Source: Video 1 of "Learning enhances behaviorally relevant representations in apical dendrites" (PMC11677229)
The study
The authors image calcium activity in the apical tuft dendrites of layer 5 pyramidal neurons in barrel cortex of awake, head-fixed mice. Brief (100 ms) air puffs deflect the whiskers in one of two directions. In conditioned mice one direction (CS+) is followed by a water reward 500 ms after the puff and the other (CS-) is not; other mice receive the same puffs without reward.

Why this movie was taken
It is an example of the raw two-photon recordings made during a behavioural session. Rbp4-Cre mice were injected in layer 5B with a virus carrying Cre-dependent GCaMP6f, a calcium sensor (grey scale, brighter when calcium rises). It is a single focal plane in layer 1; such recordings were made 40–80 µm below the pia at 30 frames per second. Playback is stated to be real time. The labels 'CS+' and 'CS-' mark stimulus onset. The field is stated as 433 x 433 µm; scale bar 50 µm. The mouse, training day and session type are not stated.

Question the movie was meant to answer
What does calcium activity in layer 1 tuft dendrites look like during a session, and does it change around the two whisker stimuli?

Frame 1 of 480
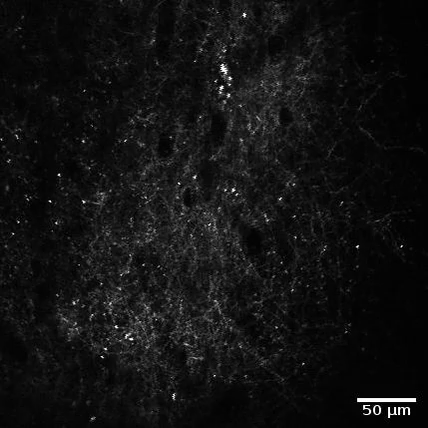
Layer 5 pyramidal neurons keep their somata hundreds of micrometres below this plane and send apical dendrites up to layer 1, where they branch into the tufts filmed here. Known work shows that tufts receive long-range cortical and higher-order thalamic input, while whisker signals reach mainly the deeper dendrites. Calcium enters tuft branches through voltage-gated channels and NMDA receptors during local spikes, broader plateau potentials or back-propagating action potentials, and GCaMP6f reports it with a decay of hundreds of milliseconds. The experiment asks whether whisker deflection in either direction recruits these branches, and whether a direction predicting water is treated differently.

No stimulus is marked yet, and the tuft appears mostly quiet: a dim mesh of thin, interwoven processes fills the neuropil, with few branches standing out along their length. A few longer segments are traceable toward the sparsely labelled edge; most others cross the plane obliquely and show only as short pieces or dots. The dark gaps are probably blood vessels or unlabelled cell bodies. The brightest puncta and the cluster above the centre could be active dendrites, strongly expressing processes or autofluorescent material; one frame cannot separate calcium from sensor abundance, so only their change over time will tell.

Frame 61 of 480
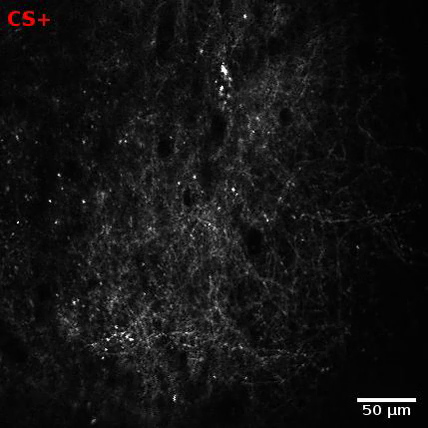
The tuft is active before any stimulus. Within the first second, a set of long, connected branches in the lower part of the field takes up calcium together along tens of micrometres, peaking near 0.7 s and mostly cleared about 300 ms later. One branch toward the lower edge stays visible longer. Such brief, shared brightening fits calcium entry during a dendritic spike or back-propagating action potentials, probably in one or a few neurons. A forked process near the sparsely labelled edge then glows faintly for about 400 ms and is fading when CS+ is marked, so ongoing activity comes in separate, small sets.

The CS+ mark has been on for about 100 ms. When it appeared, no branch brightened, but many puncta dimmed by about a quarter, which suggests that the brain moved slightly, perhaps because the mouse flinched or whisked. Only now do branches begin to gain calcium: short segments beside the lower-left puncta and thin branches toward the sparsely labelled side. The order suits recruitment by the puff, but movement or coincidence could also explain it. The image is renewed only every 100 ms, so latency is no finer than that. The upper cluster stays bright, favouring strong expression or autofluorescence.

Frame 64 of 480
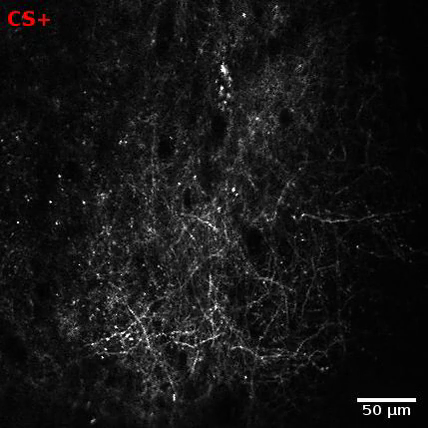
A broad set of tuft branches takes up calcium within about 100 ms, roughly 200 ms after the CS+ mark appeared. The segments that were faint or broken beside the lower-left puncta and toward the sparsely labelled side now shine as continuous processes tens of micrometres long, joined by crossing branches in the lower and central field. Their varied directions suggest dendrites of several neurons, though one plane cannot assign them.

The speed fits GCaMP6f's rise after dendritic spikes or back-propagating action potentials, probably driven by the whisker volley through deeper dendrites, perhaps with long-range input to layer 1. The response precedes any water, due 500 ms after the puff, so reward delivery cannot cause it, though expectation, arousal or movement could.

Movement is likely here: many left-side puncta are still about a fifth dimmer than before the mark, and the fine background texture is strongly altered. However, the upper cluster barely changes and whole branches gain signal where none could be traced, which refocusing alone would hardly give. This strengthens the case for stimulus recruitment, but one trial after spontaneous activity does not prove it.

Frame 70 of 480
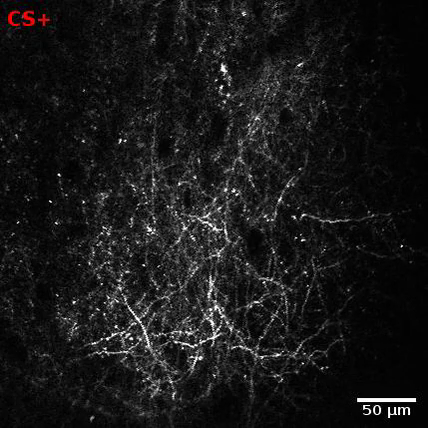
Calcium in the tuft keeps climbing over the next 200 ms, and more branches join in. The oblique dendrite beside the lower-left puncta brightens steadily and lengthens into a continuous process. The forked branches in the centre, the crossing branches below and the long process toward the sparsely labelled edge all gain too, so the recruitment spans the field.

The rise has now lasted about 300 ms, to 400 ms after the CS+ mark appeared. That is longer than one action potential would probably give and suggests continuing calcium entry. Probable sources are spike bursts, dendritic plateaus, or later cortical and thalamic input to layer 1 prolonging the whisker response; whisking or arousal could also contribute. In slices of mouse visual cortex, distal tufts gave reliable signals only when somatic spiking exceeded about 50 Hz (PMC6974354), which favours bursts here. Water is still not due.

The left-side puncta and the upper cluster have returned to their usual brightness while the branches go on gaining, so refocusing is a weaker explanation than it was at the start of the response. The background texture remains slightly altered, so some tissue movement probably persists.

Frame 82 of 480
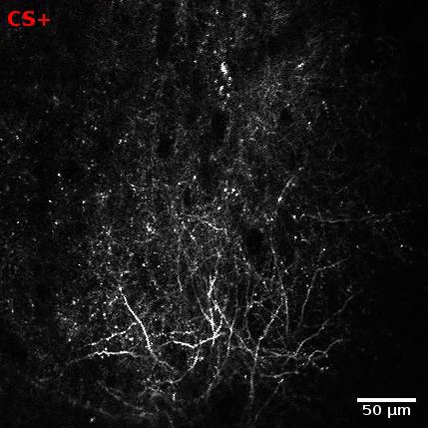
The tuft response peaks and then splits: some branches clear calcium while others hold it. The central forks and the long process toward the sparsely labelled edge peak about 500 ms after the CS+ mark appeared. The edge process then loses half its gain within about 200 ms and the forks dim over the next 300 ms, compatible with GCaMP6f's decay once spiking stops and pumps and exchangers extrude calcium. The oblique dendrite, the horizontal branch near it and the crossing branches hold their calcium for about 300-400 ms, probably because their parent neurons keep firing or had larger calcium loads.

Thin, steep processes in the lower field become clearer as their neighbours fade. They rose with the rest, peaked about 100 ms later and outlast them, so they probably belong to neurons with a longer discharge rather than to a newly recruited set. Puncta and the upper cluster keep their brightness, so the split is better explained by calcium than by refocusing.

In a conditioned mouse, water would arrive early in this interval, so licking could move the brain and reward or motor signals could sustain some branches. The peak falls at that time, so these frames cannot separate them from the whisker response.

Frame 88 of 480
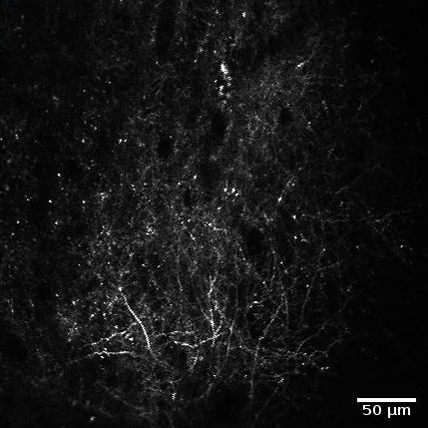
The tuft response is now mostly winding down: calcium entry has probably fallen below clearance across many branches. Over about 200 ms, the central forks, the thin steep processes below them and the branches toward the sparsely labelled edge dim progressively, some breaking into short pieces. That pace suits GCaMP6f decay after spiking stops. Many small puncta and the upper cluster stay bright, arguing against a uniform loss of signal, though jagged dendrite edges suggest slight motion or scan misalignment that may exaggerate the fading.

The oblique dendrite and its neighbours remain brightest, but the oblique's lower continuation fades. Residual calcium from a larger load, continued firing or stronger sensor expression could each explain this.

If this is a rewarded session, water was due roughly 500 ms ago, yet no second broad rise follows, so reward does not obviously recruit a new set of branches here. The CS+ mark has just gone after 1 s; it lasted far longer than the 100 ms puff and does not time the stimulus's end.

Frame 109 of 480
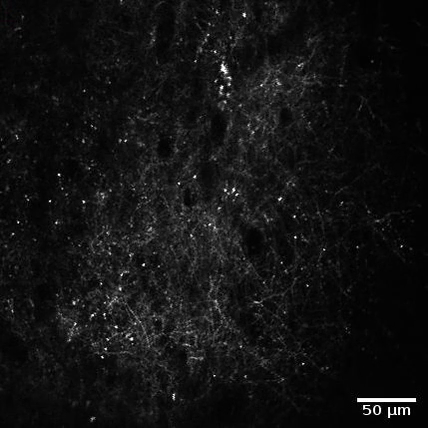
The tuft finishes clearing the calcium it gained around CS+, and a small new set of branches lights up as it does. The oblique dendrite and its short neighbours, the last to stay bright, fade steadily over about 700 ms to faint traces, as do the central forks. Such a smooth decline suits extrusion and sensor decay after a large load, and makes sustained firing in those branches less likely.

About 400 ms into the interval, a forked branch in the lower field below the large dark gap, a central diagonal and a short segment below it become distinct together within 100 ms, then dim about 200 ms later. This is probably a brief dendritic event in one or a few neurons, spontaneous or related to licking or whisking. The background texture is steady as they appear and is settling back toward its state before CS+, so calcium entry explains them better than a change of focus. The upper cluster persists, still favouring static signal.

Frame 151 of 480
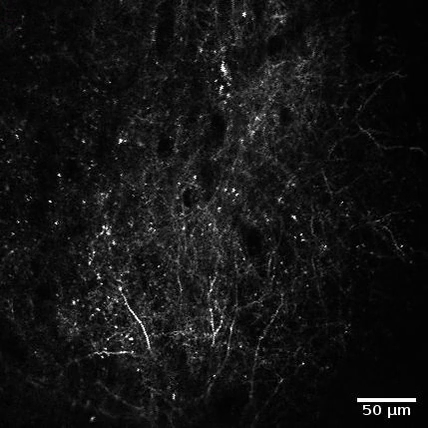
The tuft becomes active in stages without a marked stimulus. Within the first 100 ms, a thin branch that crosses the oblique dendrite beside the lower-left puncta and a horizontal branch running from it toward the centre take up a little calcium and fade again within about 400 ms. About half a second into the interval, short crossing branches in the lower centre and a chain of segments above the lower-left puncta brighten; the crossing branches then fade within about half a second, which fits a brief event in one or a few neurons. Meanwhile the oblique dendrite, which had cleared its CS+ calcium, brightens gradually. In the last 200-300 ms it rises sharply, along with a horizontal branch, the steep lower processes and long forked branches near the sparsely labelled edge.

Such a fast, widespread rise probably reflects bursts or dendritic spikes in several neurons, perhaps with whisking, licking or arousal. It comes about 3 s after CS+, too late for a direct whisker response, so at least the oblique dendrite is not selective for the puff. The background texture drifts slowly during the build-up, so tissue movement probably accompanies the activity and may exaggerate the recruitment.

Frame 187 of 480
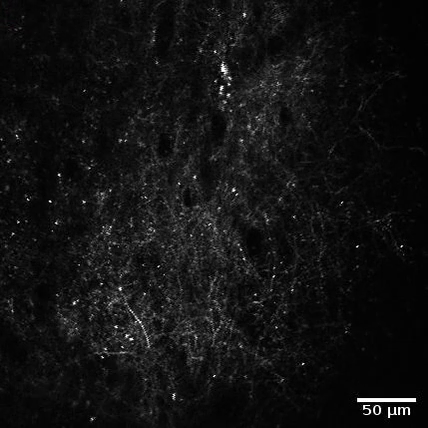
The unmarked tuft event peaks, holds and then clears. Calcium rises further over about 200 ms in the oblique dendrite, the forked branches in the lower centre, the steep processes beside them and the branches near the sparsely labelled edge. It stays high for roughly 400 ms, longer than one action potential would probably sustain, so repeated bursts or dendritic plateaus are likely. Over the last 600 ms these branches dim together, fitting calcium extrusion and GCaMP6f decay after spiking stops. The oblique dendrite again clears last, perhaps because of a larger load or more sensor.

The upper cluster and many left-side puncta hold their signal during the fading, so a calcium fall is likelier than general signal loss, though some short segments appear as the long ones vanish and a slight focal shift may add to it. An unmarked event this widespread, sharing branches with the CS+ response, shows that one trial cannot establish stimulus selectivity; whisking, licking or arousal could drive it.

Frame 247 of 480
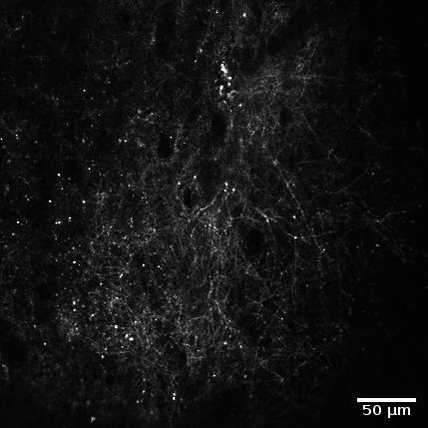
The tuft finishes clearing the unmarked event, then small sets of branches become active with no stimulus marked. The oblique dendrite loses its remaining calcium over about 650 ms and stays dim, consistent with extrusion after spiking stops. About 0.9 s into the interval, the forked process near the sparsely labelled edge and an oblique branch below it brighten and lose half their gain within about 300 ms. The same pair joined the unmarked event and the fork glowed just before CS+, so their parent neuron is probably active repeatedly, here without the oblique dendrite.

About 600 ms later, a branch beside the small central gap, the fork above the large dark gap and a long diagonal beyond it brighten together, then start to fade. They light up without the oblique dendrite, suggesting that separate neurons can be active independently.

At 8.0 s, while little else is active, the fine background of the whole field changes in a single step, reshaping puncta and the upper cluster. The movie probably joins two recordings here, so time does not run on across this point. The same three branches are bright again just after it: a second event at an unknown delay, in probably the same cell or cells.

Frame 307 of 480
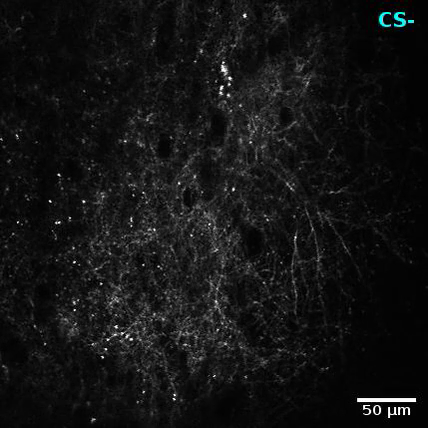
Separate parts of the tuft fire in brief, staggered events, and then a broader set begins to take up calcium after the CS- mark appears. The branch beside the small central gap and the fork above the large dark gap lose their calcium within about 300-700 ms, consistent with a short burst followed by extrusion. Meanwhile a long, steep process near the sparsely labelled edge lights up, fades, and brightens again about 1 s later, so its parent neuron is probably active repeatedly without a puff.

The CS- mark appears 300 ms before the end of this interval, when the tuft is quiet. No branch responds for the first 200 ms or so; the background texture shifts slightly about 100 ms in, so the mouse probably moved. By 300 ms the steep process is bright a third time, joined by neighbouring branches fanning toward the edge, a diagonal above them and short branches beside the lower-left puncta. Onset from quiet so soon after the mark makes a stimulus-linked response plausible, so CS+ is probably not the only direction that can recruit the tuft. The delay is longer than after CS+, when branches brightened within 100-200 ms, which leaves room for recurrent cortical input, layer 1 input, movement or arousal.

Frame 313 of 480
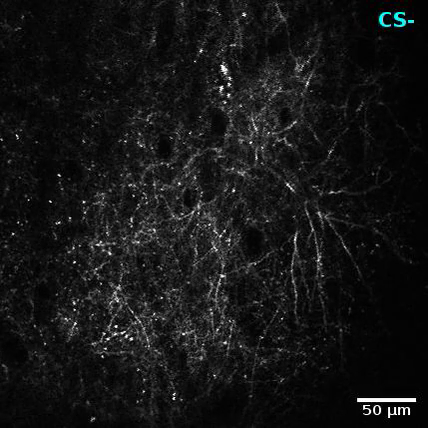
Calcium keeps rising across the tuft after CS-, with most of the recruitment coming in the second half of these 200 ms. The fan near the sparsely labelled edge, already bright, gains more, and thinner branches beyond and above it become traceable. A curved branch beneath the small central gap and crossing branches beside the large dark gap sharpen first. Then the oblique dendrite by the lower-left puncta, probably the one active after CS+, emerges as part of a fork.

Such a staggered rise across scattered branches probably reflects spikes and bursts in several neurons, with a whisker volley and later cortical or thalamic input as plausible drivers. CS- brings no water, so reward delivery is not needed for broad recruitment, and the overlap with CS+ argues against a strictly CS+-specific response. Arousal, movement or spontaneous activity remains possible.

The short streak among the lower-left puncta breaks up and the upper cluster's edges turn jagged, so tissue motion may exaggerate the gain.

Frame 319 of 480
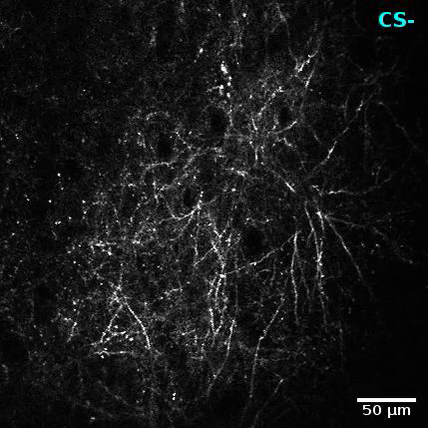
The CS- response is still building: about 700 ms after the CS- mark appeared, calcium is rising across the central and lower tuft. The fan near the sparsely labelled edge splits in two: its finer branches and the steep process, the first to respond, have nearly levelled off, while its thickest process climbs with the central set and probably belongs to a different neuron. The oblique dendrite and its partner brighten steadily into both arms of a fork. The paired steep branches in the lower centre, the crossing branch beside the large dark gap and long processes toward the lower edge also become continuous.

This staggered timing suggests different neurons or branches with separate spike histories. A rise this long exceeds what one action potential would probably give, favouring bursts, dendritic plateaus or later input to layer 1, with movement or arousal possible. As after CS+, the oblique dendrite takes part, so the overlap now looks firmer, and this build-up needs no reward.

The haze between branches thins and the upper cluster changes shape, so a focal shift probably sharpens some processes.

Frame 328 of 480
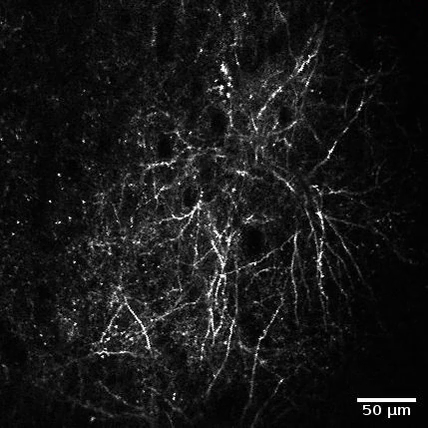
Calcium entry still outpaces clearance in much of the tuft about 1 s after the CS- mark appeared, though the gains are now uneven. A thin branch running between the lower-left fork and the paired steep branches emerges within the first 100 ms and is continuous by 200 ms. The crossing branches beside the large dark gap, the curved branch beneath the small one, the fan's thickest process and the diagonal above it also strengthen. The oblique dendrite has levelled off, partly because it nears the display's ceiling, and its partner arm fades slightly at the end, so branches are leaving the rising phase at different times.

Such late, uneven growth favours continued bursts, dendritic plateaus or later layer 1 input over a single whisker-evoked spike. By the equivalent time after CS+, most branches were already clearing. Because CS- brings no water, reward delivery cannot explain this activity; whisking or arousal could. Haze and puncta around the fork thin as long branches sharpen, so a slight focal shift may exaggerate the gains.

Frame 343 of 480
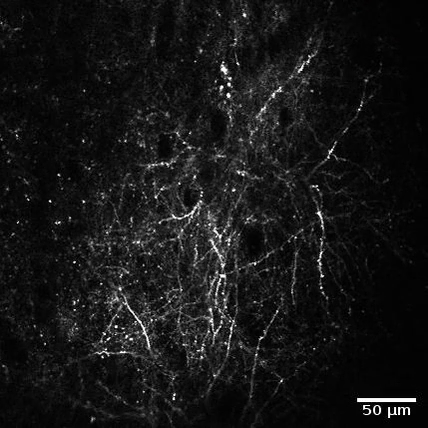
The CS- response passes its plateau and starts to clear. Most of the tuft peaks about 1.3 s after the CS- mark appeared and falls over the last 200 ms. The finer branches of the fan and the steep process beside them lead, losing calcium from about 1.2 s; they were also the first to respond, so they probably belong to a neuron with an earlier discharge. This fits GCaMP6f decay as spiking stops and calcium is extruded.

The oblique dendrite, the fan's thickest process and the curved branch beneath the small gap stay bright. Larger calcium loads, more sensor or continued firing could explain this; the oblique dendrite also cleared late after CS+, so it may simply retain signal longer.

Thin processes appear in the lower centre and off the diagonal near the sparse edge just as their neighbours fade, and the upper cluster resolves into rounder puncta. A focal shift therefore probably contributes to both gains and losses, including the breakup of the thin branch that emerged late.

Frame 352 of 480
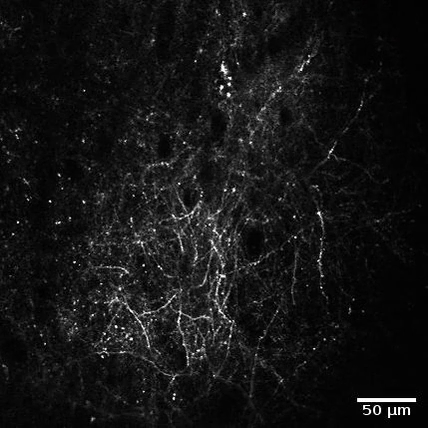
While most branches recruited around CS- clear their calcium, a different set in the lower centre lights up, about 1.5-1.8 s after the CS- mark appeared. The fan near the sparsely labelled edge, the diagonal above it, the oblique dendrite and the long lower processes dim steadily over 300 ms, fitting falling spike rates with calcium extrusion and GCaMP6f decay.

Meanwhile a curved branch meeting the oblique dendrite, a steep process and a crossing branch between them and the paired steep branches emerge within 200 ms, then level off. The curved branch takes a different path from the thin one seen near the CS- peak, which has faded, so these are probably dendrites of another neuron or two firing a late burst, with whisking or ongoing layer 1 input as possible drivers. One of the paired steep branches nearby fades quickly as they appear, so a focal shift may contribute, perhaps revealing dendrites already carrying calcium. This late change therefore cannot be credited to CS- itself.

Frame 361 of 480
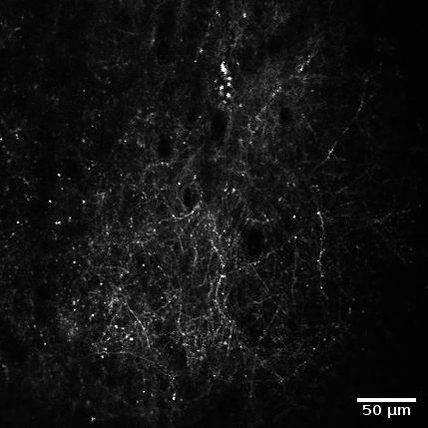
The tuft now clears calcium nearly everywhere, about 1.8-2.1 s after the CS- mark appeared, with no new branches lighting up. The late set in the lower centre shares in this: the crossing branch has nearly vanished after 300 ms, and the steep process and the curved branch meeting the oblique dendrite break into fragments. Their dimming begins within the first 100 ms, so any late burst in their parent neurons was probably short, and extrusion with GCaMP6f decay can explain the loss.

The fan near the sparsely labelled edge and the long lower processes fade too. The oblique dendrite, the curved branch beneath the small gap and the beaded steep branch beside the large one dim but stay traceable, perhaps from larger loads or more sensor. The upper cluster and many lower-left puncta hold steady, and no processes sharpen as others fade, so falling calcium explains this interval better than refocusing, though a small shift remains possible.

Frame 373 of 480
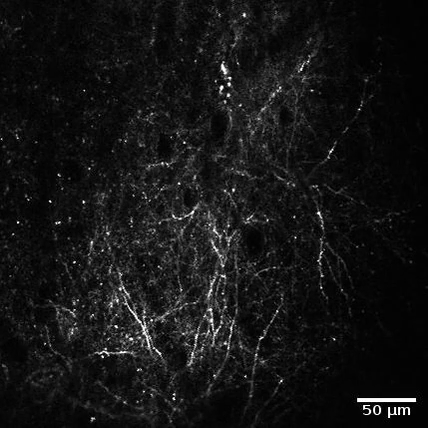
The tuft stops clearing and a broad set of branches takes up calcium again, about 2.3 s after the CS- mark appeared and with no new stimulus marked. Fading continues for roughly the first 100 ms. The oblique dendrite, the horizontal branch near it and the steep lower-central processes then brighten within about 100 ms and keep gaining. The fan's thickest process and the fork beside the large dark gap strengthen mainly in the last 200 ms.

This fast onset after a decline suggests new bursts or dendritic spikes in several neurons rather than lingering CS- calcium. Most of the active branches also took part in the CS- response, while only the oblique dendrite, its horizontal neighbour and the steep lower processes had joined the unmarked event after CS+. These neurons are therefore probably recruited together by a shared drive, such as whisking, arousal or long-range input, whose membership varies. The onset is too late for a direct puff response, and CS- brings no water.

The background texture and upper cluster hardly change as the branches brighten, unlike at the start of the CS responses, so calcium entry explains this event better than refocusing.

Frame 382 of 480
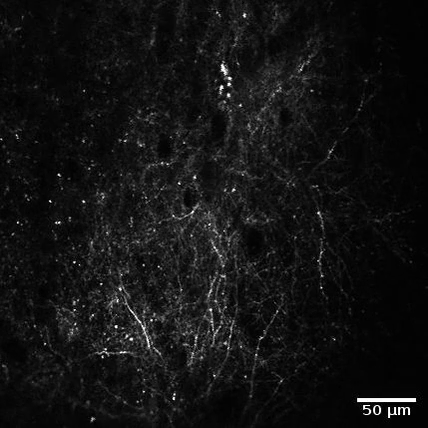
The broad unmarked event that follows CS- is already ending: calcium holds for about 100 ms, then falls across the tuft over the next 200 ms. The thin branch meeting the oblique dendrite nearly disappears, and the fork beside the large dark gap, the steep lower-central processes and the finer branches of the fan dim together. This pace fits extrusion and GCaMP6f decay once spiking stops. The plateau is shorter than the roughly 400 ms hold of the unmarked event after CS+, so the shared drive, perhaps a whisking bout or brief arousal, probably produced shorter bursts this time.

The oblique dendrite, the horizontal branch near it and the curved branch beneath the small gap dim but stay traceable. The oblique dendrite has repeatedly been among the last to clear, which favours more sensor or a larger calcium load over prolonged firing on each occasion. The upper cluster and most lower-left puncta hold steady, so falling calcium explains the loss better than refocusing, although a few newly distinct puncta allow a slight shift.

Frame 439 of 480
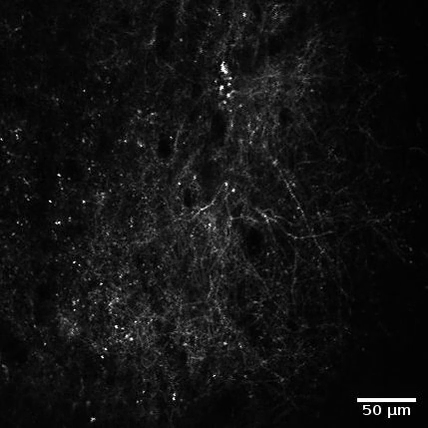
The tuft finishes clearing the broad unmarked event, rests, then produces three small events in quick succession with no stimulus marked. The oblique dendrite, the horizontal branch and the fan lose most of their calcium within about 600 ms. The paired steep branches linger faintly, and by about 1.2 s few long processes stand out, fitting extrusion and GCaMP6f decay without new bursts.

A forked branch in the lower field, a central diagonal and a short segment below it then brighten together and fade within about 300 ms. They are the same three pieces that lit up about 1.4 s after CS+, so one neuron probably fired briefly both times. The forked process near the sparsely labelled edge brightens next, and about 300 ms after its peak the branch beside the small central gap, the fork above the large dark gap and the long diagonal beyond it peak together. The same trio was active shortly before and after the join between the two recordings, again without the oblique dendrite, and the edge fork preceded it once there too. Each set probably belongs to one neuron or a few co-driven ones. The upper cluster and lower-left puncta hold steady, making refocusing a weak explanation.

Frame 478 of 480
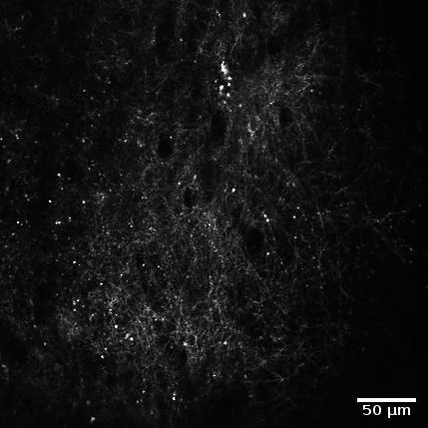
The trio of branches active at the last note clears its calcium quickly, and the tuft ends the movie nearly silent. The branch beside the small central gap, the fork above the large dark gap and the diagonal beyond it lose most of their signal within about 200 ms and are almost gone by 430 ms. That is faster than after the broad events, fitting a short burst with a small calcium load. The background texture and upper cluster stay steady, so falling calcium is the better explanation.

About 800 ms into the interval, a short segment below the small gap, the fan's beaded thickest process and the diagonal above it become faintly visible, then fade within about 200 ms. All three belong to the set recruited around CS- and in the unmarked event after it, so this is probably a weak, brief discharge of the same neurons. A few dots above the large gap brighten in the last 200 ms.

Overall, broad calcium rises occur around both CS+ and CS-, but also without a marked stimulus. One trial of each therefore cannot establish direction preference, or separate whisker input from movement, arousal or ongoing cortical drive.

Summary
Layer 5 pyramidal neurons extend apical tufts into layer 1, where synaptic input and back-propagating spikes can open calcium channels. GCaMP6f reports the calcium, which falls as pumps and exchangers extrude it.

The movie shows 16 s, probably two 8 s recordings joined at 8.0 s, each with its stimulus marked 1.9 s in. A mostly quiet tuft alternated between small and broad events. In the first recording a few branches fired near 0.7 s. After the CS+ mark (1.9 s) branches brightened within 100-200 ms, peaked 0.5-0.6 s after the mark and mostly cleared by 3.6 s. A broad unmarked event rose sharply near 4.8 s and faded after about 5.7 s; smaller sets followed. In the second, small events preceded the CS- mark (9.9 s). Fanning branches then brightened after 200-300 ms and a larger set over the next second, peaking about 1.3 s after the mark. A shorter unmarked event ran from about 12.2 to 12.8 s, and small sets fired near 14-14.6 s. The tuft ended nearly silent. Bursts or dendritic plateaus probably produced the longer rises.

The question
The movie answers partly. It clearly shows what tuft activity looks like: brief rises along connected branches, in sets ranging from a few segments to much of the field, over a dim neuropil (compare frames 1 and 478 with 73 and 337). Calcium rises from a quiet tuft after both CS+ (frames 58-73) and CS- (frames 298-337), to a similar overall level and with some shared branches, such as the oblique dendrite. The CS- rise needs no water, and the CS+ rise begins before water would be due.

It does not show that the puffs caused these changes. Broad events also occur unmarked (frames 145-187 and 367-382), and the background shifts slightly just after each mark, so the mouse probably moved. One trial each, in recordings that may be far apart, with training unknown, cannot reveal direction preference or learning.

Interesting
1. Small sets of branches recur as units. The trio near the central gaps lights up at about 7.8, 8.2 and 14.6 s, a lower fork with its diagonal at 3.3 and 14.1 s, and the edge fork at about 1.7, 5.4, 7.1 and 14.3 s, the last two times 0.3-0.7 s before the trio. Each set could be one neuron, since sibling tuft branches are usually highly correlated (PMC6974354), or a co-driven ensemble. Confidence is moderate for recurrence, low for identity and order. Sparse labelling with volumetric imaging of tufts and somata would test this.

2. A broad unmarked event follows each stimulus, about 3 s after CS+ and 2.3 s after CS-. The second largely repeats the CS- branches; the first shares only part of the CS+ set. This could reflect whisking, licking, arousal or a delayed network effect, or be chance. Confidence in a link is low. Many trials with whisker, lick and pupil tracking, plus blank trials, would test it.

3. The CS- response starts later and builds longer (about 1 s) than the CS+ response (about 0.4 s), and its early fan branches also clear first. Separate neurons driven in turn, prolonged layer 1 input or movement could explain this; training cannot be judged. Confidence is high for the timing in this pair of trials, low for a difference between stimuli. Repeated trials with a static reference fluorophore, and silencing thalamic or cortical afferents, would help.

